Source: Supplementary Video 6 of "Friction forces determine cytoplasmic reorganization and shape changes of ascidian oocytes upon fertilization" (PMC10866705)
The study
The authors film oocytes of the ascidian Phallusia mammillata before and after fertilization, and use drugs, laser cutting, micropipette aspiration and modelling to ask how the actomyosin cortex and the layer beneath it, the mitochondria-rich myoplasm, contribute to changes in cell shape.

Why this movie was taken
To probe the mechanical nature of the myoplasm. One unfertilized, dechorionated oocyte is seen with its vegetal pole facing the objective. MitoTracker Deep Red FM labels mitochondria and so marks the myoplasm (shown in blue to cyan, brighter meaning more signal). Single panel, spinning-disk confocal. A pulsed 355 nm UV laser cuts the myoplasm along a 10 µm line; the caption says a white line marks the ablation site. Frames are labelled 'Pre-cut' or 'Post-cut' with a clock, which reads 23:26 in the last usable frame; its units are not stated. The stated interval is 0.2 s. Scale bar 15 µm.

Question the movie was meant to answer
How does the myoplasm respond to being cut, both immediately and over the time that follows?

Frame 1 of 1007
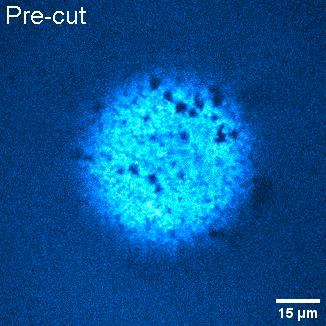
This unfertilized ascidian oocyte is at rest, with an intact layer of densely packed mitochondria, the myoplasm, beneath the cortex of its vegetal side. In *Phallusia*, a thin contractile actomyosin cortex lies under the plasma membrane, the myoplasm lines it over much of the egg but not the animal pole, and yolk-rich cytoplasm fills the interior. In earlier work, fertilization triggers a calcium rise and a cortical contraction that carries the myoplasm vegetally; later, the myoplasm is partitioned into the tail-muscle lineage.

Here MitoTracker fills a disc roughly 60 µm across, smaller than the whole egg, as expected when an optical section passes through the curved vegetal cap. The signal fades at the rim, where the layer probably curves out of focus. Mitochondria form a finely mottled, continuous sheet, interrupted by dark gaps up to about 4 µm wide that exclude them, probably yolk granules or vesicles. These gaps predate the cut and can serve as natural landmarks for displacement.

The laser will ask whether this layer behaves as a solid or a fluid. A tensed elastic sheet should recoil and gape; an unstressed solid should keep a narrow slit; a fluid should flow back and erase it. Slow closure could also reflect active repair or pushing by the cortex.

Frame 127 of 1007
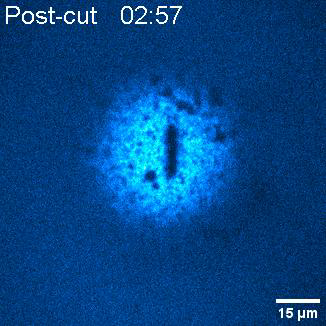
The cut myoplasm neither springs open nor flows shut, behaving like a solid under little resting tension. The laser has already left a mitochondria-free slit by 00:03, about 3 µm wide, and mitochondria 6-14 µm to either side have separated by only about 0.1 µm or less from their pre-cut positions. Over the next half minute the two sides part by at most about half a micrometre, too little to tell from focus change. At 02:57 the slit's edges are still sharp, its ends blunt and its width about 3-4 µm, so it probably reflects destroyed material rather than edges pulled apart. By the scale bar it is about 18 µm long, longer than the stated 10 µm.

Bleaching of MitoTracker could also darken the line, but its sharpness would still mean that labelled mitochondria barely mix into it. A crowded, mutually jammed or cytoskeleton-linked mitochondrial network could explain this, though a very viscous fluid might look the same this early. A gap near the slit's lower end seems slightly larger, perhaps from local rearrangement. The labelled disc shrinks and recovers repeatedly, more likely from focus changes than contraction.

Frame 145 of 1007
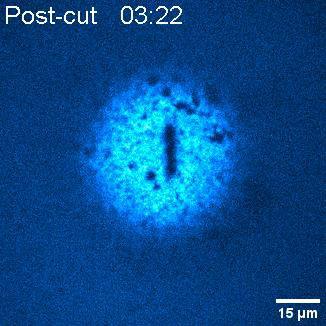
The cut myoplasm keeps its shape: neither recoil nor inflow resolves over this interval. The slit stays in place at about 18 µm long with dark, fairly sharp sides, so neighbouring mitochondria still do not invade it, as expected if they are crowded or tethered.

The myoplasm disc fades and narrows until 03:16, then is abruptly brighter and broader at 03:22, roughly 40 to 55 µm, while the slit and nearby gaps barely move. A contraction should carry these landmarks inward, so the optical plane has probably shifted, with the smaller disc lying closer to the pole. Because the slit appears at both levels, the laser probably cut through some depth of the layer rather than bleaching one plane. Its slightly narrower look at 03:22 may therefore reflect depth rather than early closure. The gap beside its lower end also looks smaller in this plane, so the enlargement I suggested earlier was probably a focus effect, not local rearrangement.

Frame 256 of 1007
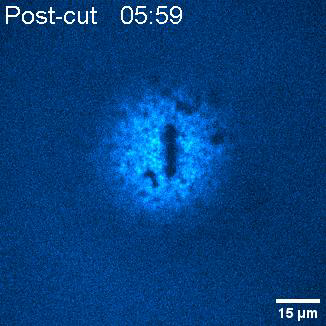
The cut myoplasm still does not heal: mitochondria leave the slit empty, and neither side retracts. If the clock reads minutes and seconds, which its steady advance per frame supports, this interval lasts over two and a half minutes, although the stated 0.2 s spacing would make it about 22 s. On the longer reading, a freely flowing fluid becomes harder to defend, while a jammed or cytoskeleton-linked layer, or an extremely viscous one, remains possible.

The slit keeps its position and its length of about 18 µm, and the larger mitochondria-free gaps around it hold their spacing. Its slightly wider look at 05:59 accompanies a smaller, dimmer disc, so an optical section nearer the pole explains it better than delayed opening.

Two small gaps near its lower end, separate at 03:22, are joined from 03:47 onward in both larger and smaller sections. This partly revives the local rearrangement I dismissed: a few mitochondria may shift between neighbouring vesicles without the layer flowing as a whole.

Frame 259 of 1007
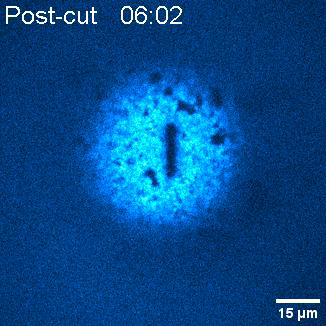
The myoplasm has not visibly changed in these three clock units: the cut neither closes nor gapes, and mitochondria still do not enter it. The labelled disc widens from roughly 40 to 50 µm and brightens, yet the slit stays about 18 µm long and the mitochondria-free gaps beside it and toward the rim keep their positions. An expanding layer would have carried these landmarks outward, so the optical section has more likely moved deeper into the curved vegetal cap. For an egg roughly 140 µm across, a shift of only about 2 µm would be enough.

The slit is again straight and about 3 to 3.5 µm wide, which supports reading its wider, uneven look at 05:59 as a focus effect rather than opening. Its persistence at both levels fits a cut extending through some depth of the layer. The two small gaps near its lower end remain joined, consistent with a lasting but very local rearrangement.

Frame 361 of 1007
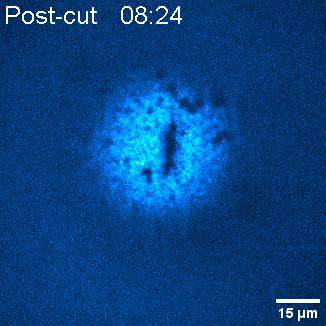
The cut myoplasm remains unhealed and barely deformed. Mitochondria on both sides still do not flow into the slit, which keeps its length of about 18 µm more than two minutes later if the clock is in minutes and seconds. This continues to favour a crowded or cytoskeleton-linked layer, or one so viscous that it has not yet had time to relax.

The slit's sides become rougher and slightly wider, and it tilts a few degrees by 08:24. Its lower end and the neighbouring mitochondria-free gap shift about 1-1.5 µm the same way, while the gaps beyond its upper end move about 1 µm the other way. Neighbouring landmarks moving together suggest a slight rotation or shear of a coherent layer, not one wound edge retracting. However, the labelled disc first widens, then gradually shrinks and dims as the slit roughens and tilts, so sectioning a slightly oblique cut nearer the pole could produce much of this. The joined gaps remain joined.

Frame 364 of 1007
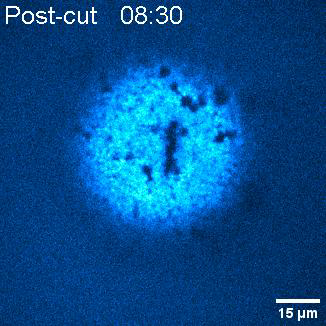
The cut myoplasm holds its shape across these six clock units, with no sign of healing or gaping. The slit remains about 18 µm long and free of labelled mitochondria. The labelled disc dims and shrinks at 08:27, then rebounds to roughly 55 µm across by 08:30, while the joined gaps and those toward the rim stay within about half a micrometre. That again fits a focal plane moving deeper into the curved cap, not a spreading layer.

This deeper section helps with the tilt I partly blamed on focus: the slit still leans a few degrees and has uneven sides even in a broad, bright section, whereas it was straight in a similar one near 06:00. A small, slow shear or rotation of the layer is therefore more likely. The slit looks slightly narrower, with a small side pocket at its lower end, but both could reflect depth. Mitochondria at the edges may be shifting locally, without collective flow into the cut.

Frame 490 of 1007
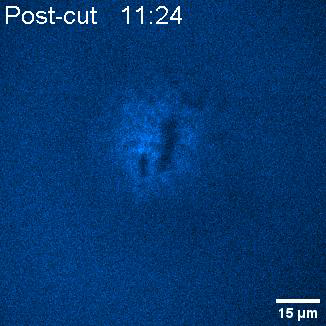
The cut myoplasm still holds its shape almost three minutes later by the clock. The slit remains about 18 µm long and largely free of labelled mitochondria, so neither collective inflow nor recoil has begun. The labelled disc shrinks from about 55 to under 30 µm, fading most steeply after 10:28, while the joined gap stays close to the slit. A contraction should have pulled the two together in proportion, so the section has probably moved several micrometres toward the pole; bleaching could add dimming but would not shrink the disc this way.

The slit thus persists into the shallowest part of the layer sampled so far. Its wider, blurred look at 11:24 may reflect a broader cut there or weak signal, not late opening. Its tilt changes by only a degree or two up to 10:28, so the slow shear or rotation I favoured at 08:30 pauses. After that the slit and joined gap shift together by about 1-2 µm, so the layer or the whole egg moves as one piece, though the fading signal leaves any turn uncertain. The lower side pocket also comes and goes, so it is no evidence of mitochondrial rearrangement.

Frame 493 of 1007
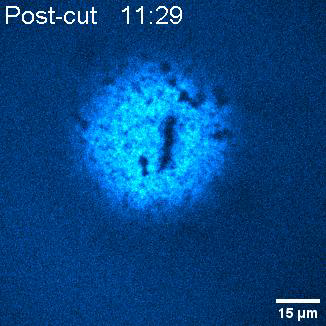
The cut myoplasm is still unhealed and has kept its shape. In these five clock units the labelled disc jumps from under 30 to about 52 µm across and brightens sharply, nearly all of it by 11:26, while the slit stays about 18 µm long and its neighbouring gap stays within about half a micrometre. A layer spreading that much would have carried them apart, so the optical plane has returned deeper into the curved cap. The recovered MitoTracker signal also shows that bleaching caused little of the earlier dimming.

The slit is again sharp-edged and about 3 µm wide, so its broad look at 11:24 was not opening. Compared with the similar section at 08:30, the surrounding gaps have turned by roughly 4°, while the irregular, slightly bent slit leans only a degree or so more, at about 5°; this supports a slow, slight rotation of the layer. The side pocket has returned at its lower end, probably a depth-dependent irregularity of the cut. Mitochondria around it remain packed, probably crowded or tethered too firmly to flow in.

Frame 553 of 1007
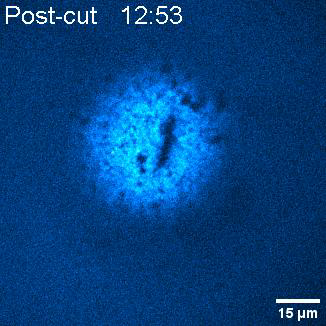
The myoplasm still neither heals nor gapes after another 84 clock units, but it turns slightly as one piece. The slit keeps its length of about 18 µm and most of its 3-4 µm width, and mitochondria have not flowed into it. A simple fluid with enough surface or cortical tension to drive flow would by now be rounding or shortening the slit, so the layer probably carries a yield stress, from crowding or cytoskeletal links, or relaxes extremely slowly.

The slit's lean roughly doubles, from about 5° to about 10°, and the mitochondria-free gaps around it turn in the same sense by about 4°. A coherent layer, or the whole egg, rotating therefore explains most of the lean. Depth adds to it: the side pocket disappears and the lower tip tapers as the labelled disc shrinks and dims to about 46 µm, as expected of an irregular cut sampled nearer the pole. The joined gap beside the slit, close to the centre of the turn, moves only about half a micrometre. The joined gap's narrowing waist is equally likely to be a depth effect.

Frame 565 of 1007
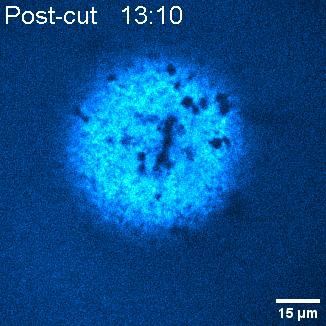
The cut myoplasm still neither closes nor gapes, and mitochondria leave the slit open along its length of about 18 µm. The labelled disc fluctuates, then jumps between 13:04 and 13:07 to roughly 60 µm across, while the joined gap and the larger gaps beyond the slit's upper end stay within about 1 µm. For an egg about 140 µm across, this fits an optical plane about 3 µm deeper than at 12:53, so the cut probably spans much of the layer's thickness.

With that jump, several faint mitochondria-poor patches appear together around the slit. Deeper sections of a curved cap reach the layer's inner face first near the centre, so these are probably yolk or vesicles protruding into the myoplasm, rather than mitochondria suddenly dispersing. The slit's upper part stands straighter and its lower end forks where the side pocket returns, which again suggests a cut that is irregular with depth, perhaps merging with neighbouring gaps, rather than a deforming layer.

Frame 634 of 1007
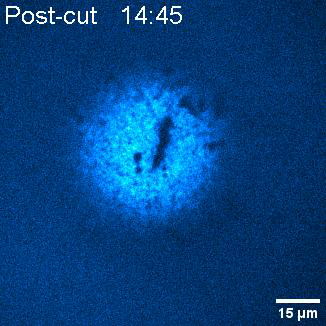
The myoplasm still holds the cut open without healing or recoiling, about a minute and a half later if the clock reads minutes and seconds. Mitochondria leave the slit empty along its length of about 18 µm and its 3-4 µm width. The labelled disc shrinks gradually from about 60 to 48 µm and dims, while the joined gap and those beyond the slit's upper end move only about 1 µm. In an egg about 140 µm across, this fits a section drifting some 3 µm toward the pole.

The faint mitochondria-poor patches vanish by 13:27 as the disc first narrows, supporting my reading of them as yolk or vesicles pressing into the layer's inner face.

The slit now leans about 12-13° with a tapered lower tip, only slightly more than at 12:53 in a similar-sized section, and the gaps around it have not turned measurably. The layer's rotation has therefore paused, and there is no sign of progressive shear. The layer stores the cut's depth-dependent form, as a jammed or cytoskeleton-linked material would, though extremely slow viscous relaxation remains possible.

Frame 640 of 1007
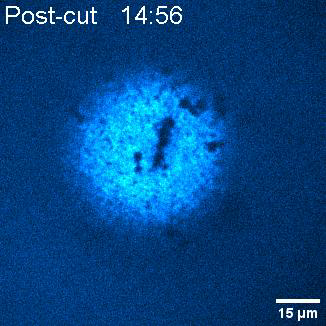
The myoplasm keeps its cut open and its shape fixed, with neither healing nor recoil. The labelled disc jumps from about 48 to 60 µm across by 14:51, then falls back to roughly 50 µm by 14:56, while the slit and the gaps around it shift by no more than about 1-2 µm and return. A section dipping some 3 µm deeper into the cap and partly coming back explains this better than a layer spreading and contracting within seconds.

At the deepest point the slit stands upright with ragged, branched ends, and mitochondria-poor patches reappear near it, then mostly vanish by 14:54 as its lean returns. This repeat of 13:07 strengthens the view that yolk or vesicles indent the layer's inner face there, and that packed mitochondria preserve a depth-dependent cut. The pocket at the slit's lower end is probably a neighbouring vesicle gap that meets the cut only in deeper sections. The joined gap's waist also changes with depth, which weakens my earlier case for local rearrangement.

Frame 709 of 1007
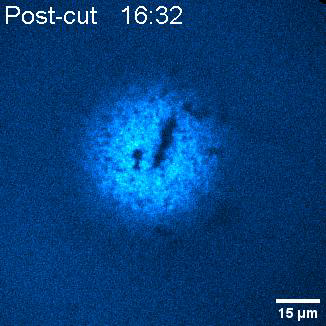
The myoplasm keeps the cut open while the whole layer makes a further small turn, with no healing. Mitochondria leave the slit clear along roughly 18 µm, at a width of about 3-4 µm, so there is still no collective inflow or retraction more than a minute and a half later if the clock reads minutes and seconds.

The labelled disc shrinks slightly, to about 46 µm, and dims after 15:27, while the lower side pocket vanishes by 15:58, as in earlier shallow sections. The slit's lean grows by about 6°, to just under 20°, and the gaps beyond its upper end, the gap near the rim and the joined gap all shift about 1-2 µm in the same rotational sense, equivalent to a turn of about 6°. An oblique cut alone would not move distant landmarks, and the match between slit and landmarks leaves little for depth to explain. A slight rotation of the egg could do this without deforming the myoplasm, though sliding of the layer beneath the cortex is not excluded.

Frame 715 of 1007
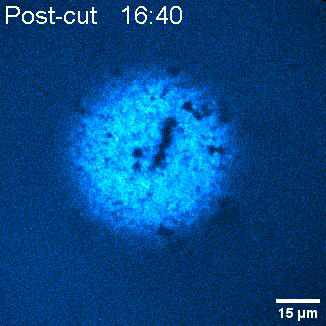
The myoplasm still holds the cut open without healing or recoiling. Mitochondria leave the slit, about 17-18 µm long and 3-3.5 µm wide, largely empty. The labelled disc, steady to 16:34, jumps from about 46 to 61 µm across by 16:37, then falls to about 56 µm. Gaps beyond the slit's upper end and toward the rim stay within about 1 µm, so the optical section has again dipped deeper into the cap; the layer has not spread.

At the deepest point the slit bends and branches, and mitochondria-poor patches almost link it to the neighbouring gaps. By 16:40 most of its straight, leaning form has returned, so packed mitochondria are preserving a depth-dependent cut.

The joined gap is now two separate pits in both deeper sections, so its joining was probably mostly a depth effect rather than the lasting rearrangement I proposed. The outer gaps' stability across this jump also makes the slight egg rotation I suggested at 16:32 more plausible.

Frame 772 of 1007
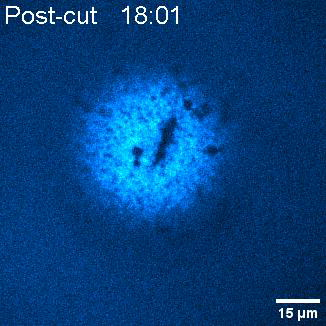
The myoplasm still holds the cut open 81 clock units later, with no healing or delayed recoil. The slit remains about 17-18 µm long and 3-3.5 µm wide at its middle, so packed mitochondria are still resisting whatever weak forces might drive them into it. Local jamming or cytoskeletal links could provide this resistance, and extremely slow viscous relaxation remains possible.

The labelled disc narrows from about 55 to 46 µm by 17:33, then widens only slightly. The lower tip of the slit loses its ragged fork and tapers, as in earlier sections nearer the pole. The two pits beside it reconnect through a thin waist, which supports reading their joining and separation as depth effects rather than mitochondrial rearrangement.

The slit's lean grows by only a degree or two, to about 19°, and the surrounding gaps turn by about 1°. The slight rotation I inferred at 16:32 has therefore nearly stopped, and the lean does not need an oblique cut to explain it.

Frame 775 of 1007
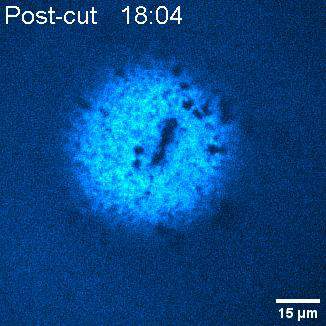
The myoplasm still neither closes nor gapes over these three clock units. The slit keeps its length of about 17-18 µm and a width of 3-4 µm, so packed mitochondria continue to line the cut without flowing in. The labelled disc widens from about 48 to 57 µm and brightens, while the gaps beyond the slit's upper end and toward the rim stay within about 1 µm. A section roughly 2 µm deeper in the curved cap fits this better than a spreading layer.

The deeper section resolves the blurred gap near the rim into separate pits, and the two pits beside the slit lose their connecting waist, again a depth effect. The slit's lower end changes from tapered to blunt and broad, as expected of an irregular cut. Its lean stays near 20° at this depth, well above the 5° or so in a broad section at 11:29, so the lean is mostly a real turn of the layer, probably with the egg, rather than an oblique cut.

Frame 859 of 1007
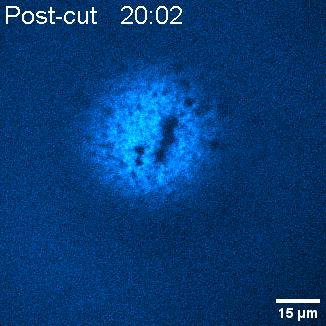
The myoplasm still holds the cut open after almost two more minutes by the clock, with neither collective inflow nor recoil. The slit remains about 17 µm long; its upper half looks wider and blurrier, roughly 4-5 µm, as in earlier shallow sections. The labelled disc gradually dims and shrinks from about 57 to 45 µm while the pits beside the slit keep their distance from it within about 1 µm, so the optical section has probably drifted toward the pole. The two pits reconnect through a thin waist, repeating the depth effect.

The slit's lean holds or eases slightly, to about 17-18°, and the rim gap shifts about 1 µm against the earlier rotational sense. The egg rotation or shear I allowed for at 18:04 has therefore not progressed. The disc's lower edge retreats far more than its upper one, moving its centre about 3 µm toward the slit's upper end, while the slit itself moves only about 1 µm; the egg has probably drifted or rolled slightly. Packed or cytoskeleton-linked mitochondria still best explain the persistent cut, although extremely slow relaxation is not excluded.

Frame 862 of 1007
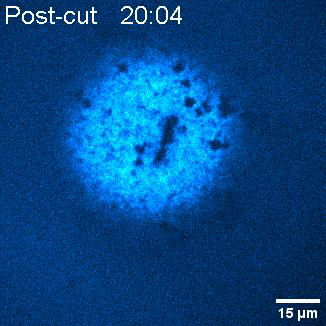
The myoplasm still neither heals nor recoils, and its mitochondria keep the cut open along about 17 µm. The labelled disc brightens and widens abruptly, from about 46 to 57 µm, within the first clock unit and then holds. The pits beside the slit and the gaps beyond its upper end and toward the rim stay within about 1 µm. A layer spreading by a quarter would have carried the outer gaps several micrometres, so the optical section has probably returned 2-3 µm deeper into the cap.

The slit's upper half is again sharp and about 3.5 µm wide, so its broad look at 20:02 was a depth effect, not opening. Its lean of about 17° is no greater than in a similarly broad section at 18:04, which argues against ongoing shear or rotation over these two minutes. The disc regains its extent on all sides but stays centred about 3-4 µm from its place at 18:04, farther than the slit has moved, which supports a slight drift or roll of the egg. Jammed or tethered mitochondria remain the likely cause, though extremely slow relaxation is still possible.

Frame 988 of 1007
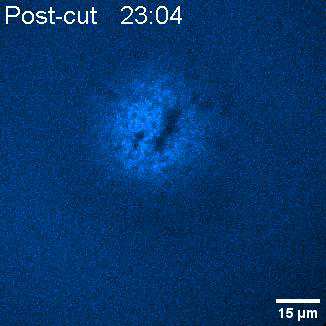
The myoplasm still holds the cut open after three more minutes by the clock, with no recoil or rapid inflow. The slit remains about 3.5-4 µm wide and about 17 µm long. That is only a micrometre or two less than early in the movie, and at this small, blurred disc gives no clear sign of mitochondria creeping into its ends.

The labelled disc gradually dims and narrows from 57 to roughly 35 µm, again fitting an optical section drifting toward the pole. Focus alone does not readily explain another change: mainly after 22:02, the slit and adjacent pits shift about 2-3 µm the same way while the gap beyond the slit's upper end moves less, mostly sideways. The slit and the line from the pits to that gap both turn by roughly 5-10°, with that distance nearly preserved, as expected if the egg rolls or turns carrying a coherent layer. The slight egg rotation I thought had stopped at 20:04 has probably resumed.

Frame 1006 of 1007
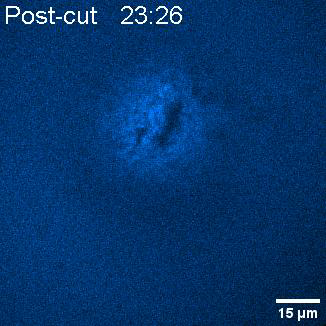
The myoplasm ends the recording with its cut still open, having neither recoiled nor flowed shut over roughly 23 minutes if the clock reads minutes and seconds. The slit remains about 17 µm long, so mitochondria have not visibly crept into its ends. Its broad look, about 4-5 µm, and its blunter lower end come with a dimmer, slightly smaller disc, as in earlier sections near the pole.

The slit and the pits beside it shift together by only about 1 µm, keeping their separation, and the lean does not increase. The layer therefore still moves as one piece, and the rotation I thought had resumed has not clearly continued.

Overall, the myoplasm behaves as a solid with little resting tension, probably because its mitochondria are crowded or cytoskeleton-linked; the movie cannot separate these. Such a layer could resist bending or compression when the cortex contracts after fertilization, though that is not tested here.

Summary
The myoplasm, a mitochondria-packed layer beneath the contractile cortex, stays a coherent sheet after cutting. It is intact in frame 1. By 00:03 the laser has left a slit without labelled mitochondria, about 18 µm long and 3 µm wide, and the mitochondria beside it have hardly moved. The slit neither gapes nor closes through 13:10, 18:01 and 23:26. The last image, at 23:29, returns to a bright, broad section and shows it still clear, about 17 µm long and 3 µm wide. The labelled disc's slow narrowing and abrupt widening mostly reflect the optical plane drifting in the curved cap and being reset.

Between frame 1 and 18:01 the pits beside the slit, the gaps beyond its upper end and the rim gap turn together by roughly 27°, and the slit by about 21°. The slit's growing lean is therefore largely rotation, with a smaller part from an irregular cut seen at different depths. The turn comes in steps, mainly between about 10:30 and 13:10 and between 15:24 and 16:40, with a further few degrees near the end. The egg, or at least its myoplasm, turned as one piece.

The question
The movie answers largely. Immediately, the myoplasm is left with a slit and shows almost no recoil: by 00:03 mitochondria on its two sides have separated by about 0.1 µm or less, and over the next half minute by no more than about half a micrometre, which focus could account for. A recoil that reversed before 00:03 could be missed. Over the following 23 minutes, if the clock reads minutes and seconds, the slit persists (frames 361, 565, 772, 1006) without mitochondria flowing in, and at matched depth its width does not change measurably. This fits a solid-like layer with little resting tension. It does not measure stiffness, separate elasticity from yield stress or very slow viscous flow, or exclude bleached mitochondria lying in the slit.

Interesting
1. The myoplasm rotates by some 25-30° while its landmarks nearly keep their spacing. Whole-egg turning is likely, but sliding of myoplasm with or under the cortex is possible. I am fairly sure of the turn and unsure of its cause. Tracking membrane beads, cortical actin and mitochondria together, in held and free eggs, would separate these.

2. The slit shortens slowly by about 1.5 µm (8%) at matched depth, without narrowing. The landmarks around it also draw closer along the slit's direction by about 5%, but not across it. Much of the shortening may therefore be slow deformation of the layer, or foreshortening as the egg rolls, rather than mitochondria creeping into the ends. Confidence is moderate in the shortening and low in its cause. Repeated z-stacks with the egg held, with and without actin or microtubule drugs, would test it.

3. Mitochondria-free pits persist for most of the movie and turn with the layer, so vesicles or yolk may be embedded in it. I am confident they persist, but not of their identity. Yolk, membrane and ER dyes, followed by optical-tweezer pulling, would identify them and test their anchorage.

